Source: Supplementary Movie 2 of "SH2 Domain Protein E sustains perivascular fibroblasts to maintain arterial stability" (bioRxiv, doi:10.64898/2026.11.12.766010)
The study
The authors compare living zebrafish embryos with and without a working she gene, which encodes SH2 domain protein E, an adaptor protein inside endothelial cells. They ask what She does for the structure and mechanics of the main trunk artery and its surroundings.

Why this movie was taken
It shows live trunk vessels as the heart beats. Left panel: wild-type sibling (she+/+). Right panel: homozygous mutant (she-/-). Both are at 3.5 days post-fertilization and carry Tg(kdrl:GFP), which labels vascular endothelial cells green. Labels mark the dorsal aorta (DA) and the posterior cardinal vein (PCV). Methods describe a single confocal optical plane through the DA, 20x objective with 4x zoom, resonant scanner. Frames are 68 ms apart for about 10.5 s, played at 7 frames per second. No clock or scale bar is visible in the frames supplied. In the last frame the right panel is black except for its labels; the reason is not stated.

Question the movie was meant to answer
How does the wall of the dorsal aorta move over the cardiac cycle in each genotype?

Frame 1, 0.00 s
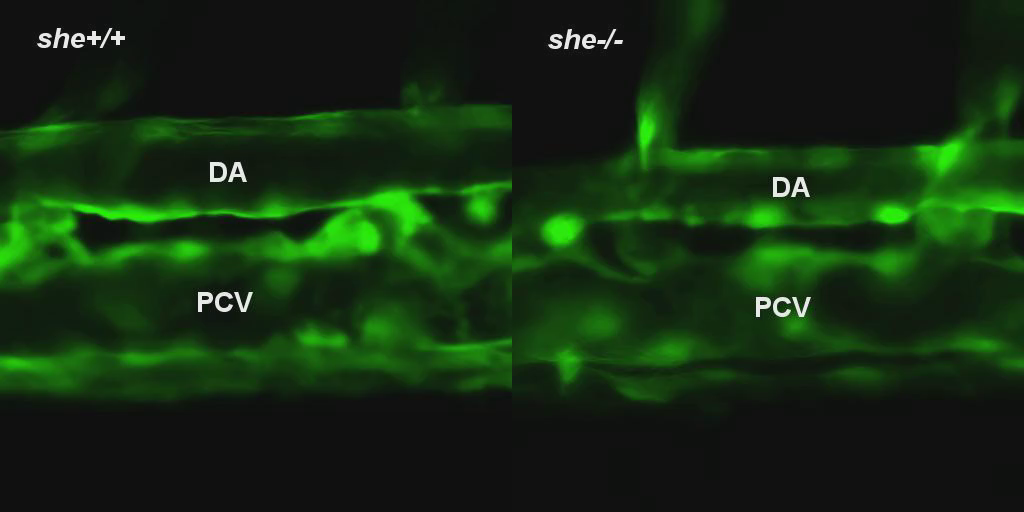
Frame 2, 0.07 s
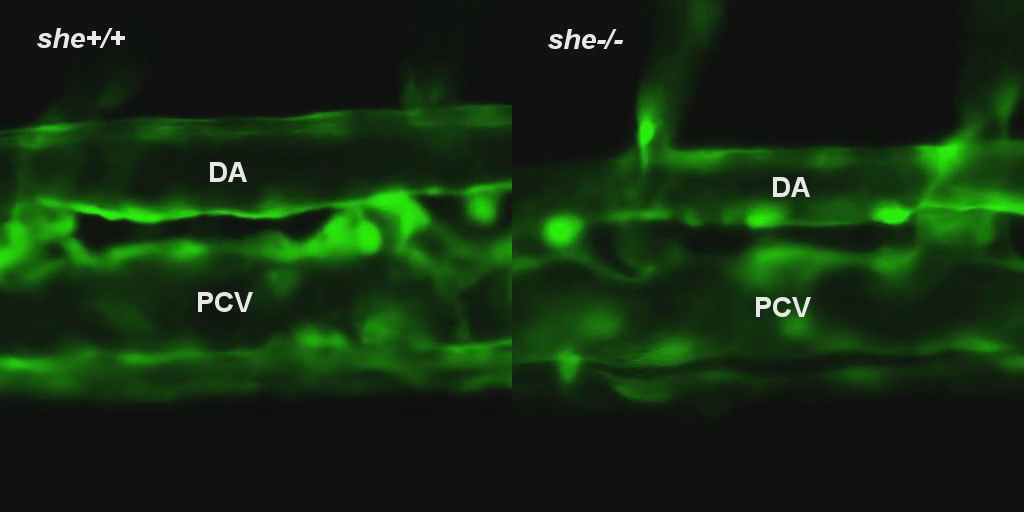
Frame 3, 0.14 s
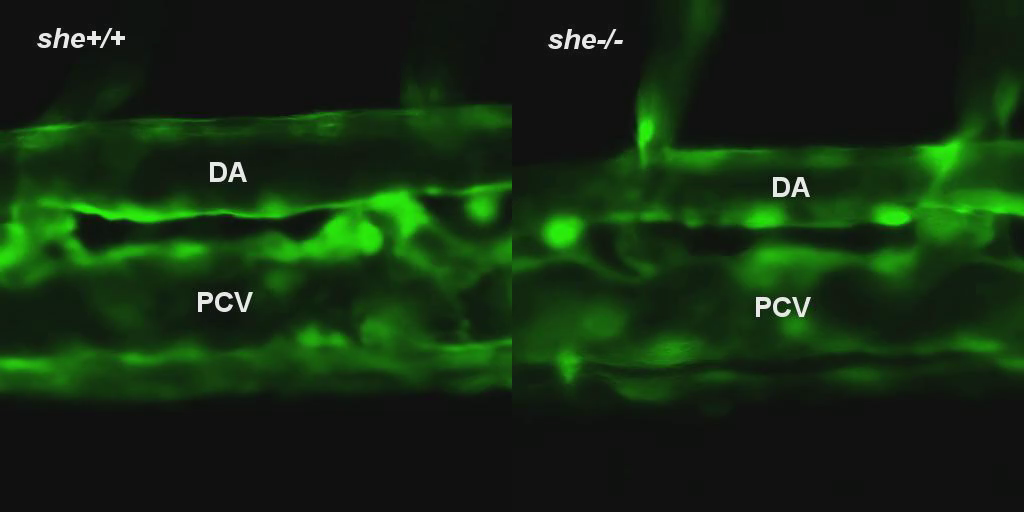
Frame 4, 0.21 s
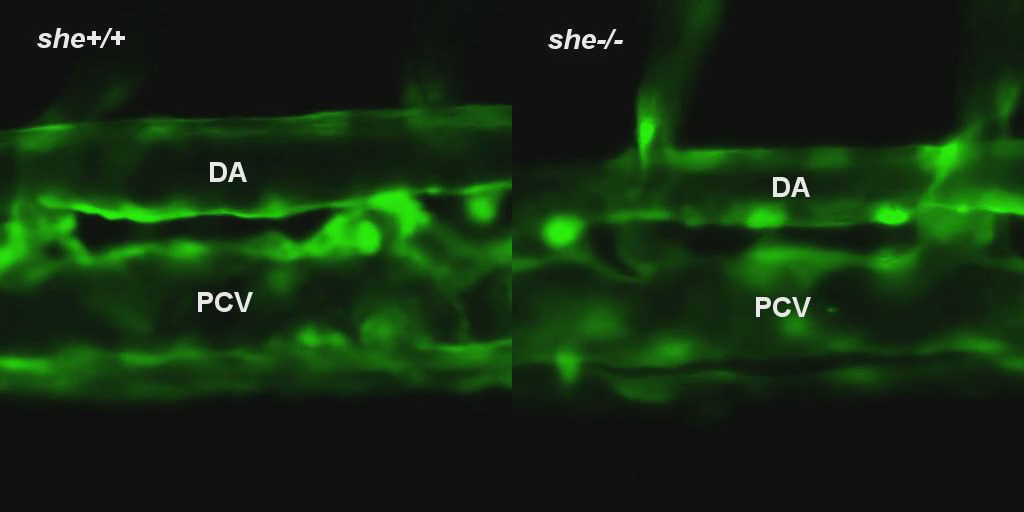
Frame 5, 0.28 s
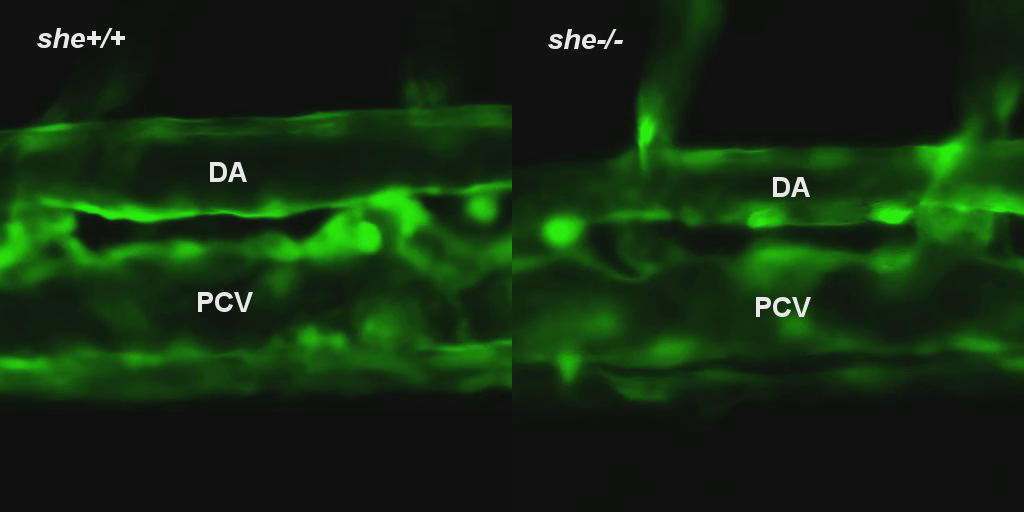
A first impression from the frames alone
The mutant aortic floor travels proportionally further on each beat while mean calibre stays constant. The notes measure about 1.4 to 2.9% of calibre in the mutant, against 0.7 to 1.1% along most of the sibling and a little over 2% near one end. If the planes are equivalent, this could mean a more compliant wall, a stronger pulse or looser tissue beneath the floor. At equal pressure and wall properties a narrower tube carries less wall tension, so narrowness alone should not increase stretch. Because She is an endothelial adaptor, a change in junctions, cytoskeleton or matrix is plausible, but this is inference. The ranges overlap, the travel is small and there is one embryo per genotype.

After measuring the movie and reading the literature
Mutant aorta floor moves more each heartbeat
In the one mutant and one sibling zebrafish embryo filmed, the floor of the main trunk artery moves about twice as far per beat, relative to vessel width, in the she mutant; the paper already reports this for 17 embryos per genotype, and in this pair an off-centre view or a different pulse could produce it without a softer wall.

This is one mutant and one sibling embryo, without pressure, cross-section or timestamps, so the movement can be measured but its cause cannot be tested here.

With each heartbeat both aortas widen almost wholly downwards: the roof scarcely moves while the floor swings. The first reader saw this correctly. Tracking that recovered injected movement to within about 5% gives floor travel of 0.5-1.6 px in the sibling and 0.9-2.1 px in the mutant, 0.6-2.0% and 1.4-3.75% of calibre. The ratio of medians is 1.96 as a fraction but 1.27 in raw pixels; the rest is the narrower mutant image, 59.5 against 87 px. An inner-edge tracker agrees in direction, 2.2 against 3.3%.

This is the paper's own result. Fig. 2 uses these two embryos and plots 17 per genotype, p<0.01, and the Discussion allows that pulse pressure may contribute. It is not new.

The movie adds three cautions. First, geometry. If the plane missed the mutant vessel's centre and its true width matched the sibling's, the shorter chord would inflate fractional change 2.1-fold and raw travel 1.46-fold, more than the difference seen. One plane cannot exclude this. Second, timing. The pulse repeats every 7.07 frames in the sibling and 4.18 in the mutant, 2.08 and 3.5 Hz at the stated 68 ms. I found no heart rate in the text, and both heart movies, of other embryos, give nearly equal rates. Either this pair differed in heart rate or the panels differ in frame interval. Third, the 'expanded' stills of Fig. 2 look about 8% larger than the 'contracted' ones in both genotypes by fixed landmarks, so the drawn lines overstate the change; the plotted values match the movie's scale and seem unaffected.

I also asked whether the mutant pulse reaches the vein more easily, as looser tissue between the vessels might allow. The vein's roof moves further in the mutant, but relative to the artery floor the ranges overlap, and the vein's lower wall moves about as much in the sibling. This does not support a clear difference in coupling.

Judgement: confirmed in 1 of 1 pair; about 80% likely true of the genotype, on the authors' plot. Softer wall or surroundings as main cause is about 45%, inferred from reduced stromal cells, not measured. Earlier papers opened concern static diameter and collagen and vessel shape. Centred planes, heart rates and pressure-diameter data would settle it.

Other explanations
1. Off-centre plane (about 40% as a major contributor in this pair). A chord magnifies fractional change by (true/chord) squared: 2.14 if the mutant's true outer diameter were the sibling's 87 px, 1.59 if 75 px. Raw travel is magnified too, 1.46-fold at 87 px, more than the observed 1.27, so raw pixels do not rescue the finding. For: blurred left end of the mutant vessel. Against: mutants do narrow by 4 dpf, so part of the narrowness may be real. Test that would decide, a cross-section or z-stack of these embryos, is not available.
2. Stronger or different pulse (about 35% as contributor): larger bulbus and atrial swing; the authors concede pulse pressure. No pressure data.
3. Unequal frame interval between the panels, or a real rate difference (about even, inferred): 1.69-fold in frames per beat, mutant clip four frames shorter, equal rates in heart movies. A timing error cannot create the difference in travel.
4. Bulk movement or drift (under 5%): roof and intersegmental bases stay still.
5. Compression, focus flicker or noise (under 3%): injection, off-frequency and gain tests.

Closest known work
Nearest: source preprint 10.64898/2026.11.12.766010 (opened): same observation, same embryos, larger sample. Left as new after it: only the unexplained frames-per-beat difference and the Fig. 2 magnification, neither a biological finding yet. 
PMC10798624 (opened): earlier she paper; aorta wider at 1-2 dpf, narrower at 4 dpf; static diameter, no pulsation or heart rate in the passages returned. 
PMC7644104 (opened): ablating sclerotome-derived perivascular cells reduces vessel collagen and mean aorta and vein diameter; no cyclic strain in the passages read, no she. 
PMC11848543 (opened): angiotensin II widens the larval aorta; static diameter. 
PMC8775119, PMC10217568: search hits only, not opened, not tested.

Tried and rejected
Drift, whole-field movement, brightness gain and saturation: rejected as causes. Columns under text labels gave false zero motion and were dropped. Sibling columns with the tracker below the floor (x = 330, 420, 480 dropped; 450 replaced by 435) and other columns (205, 390 handled as) changed the ratio from 3.0 to 1.96, so the smaller is reported. Stronger mechanical coupling to the vein in the mutant: first suggested by checks, weakened by the matched test. Raw-pixel excess as an argument against an off-centre plane: rejected. Subharmonics of the mutant beat: none. Bleaching or time trend in travel: none. True frame interval could not be recovered.

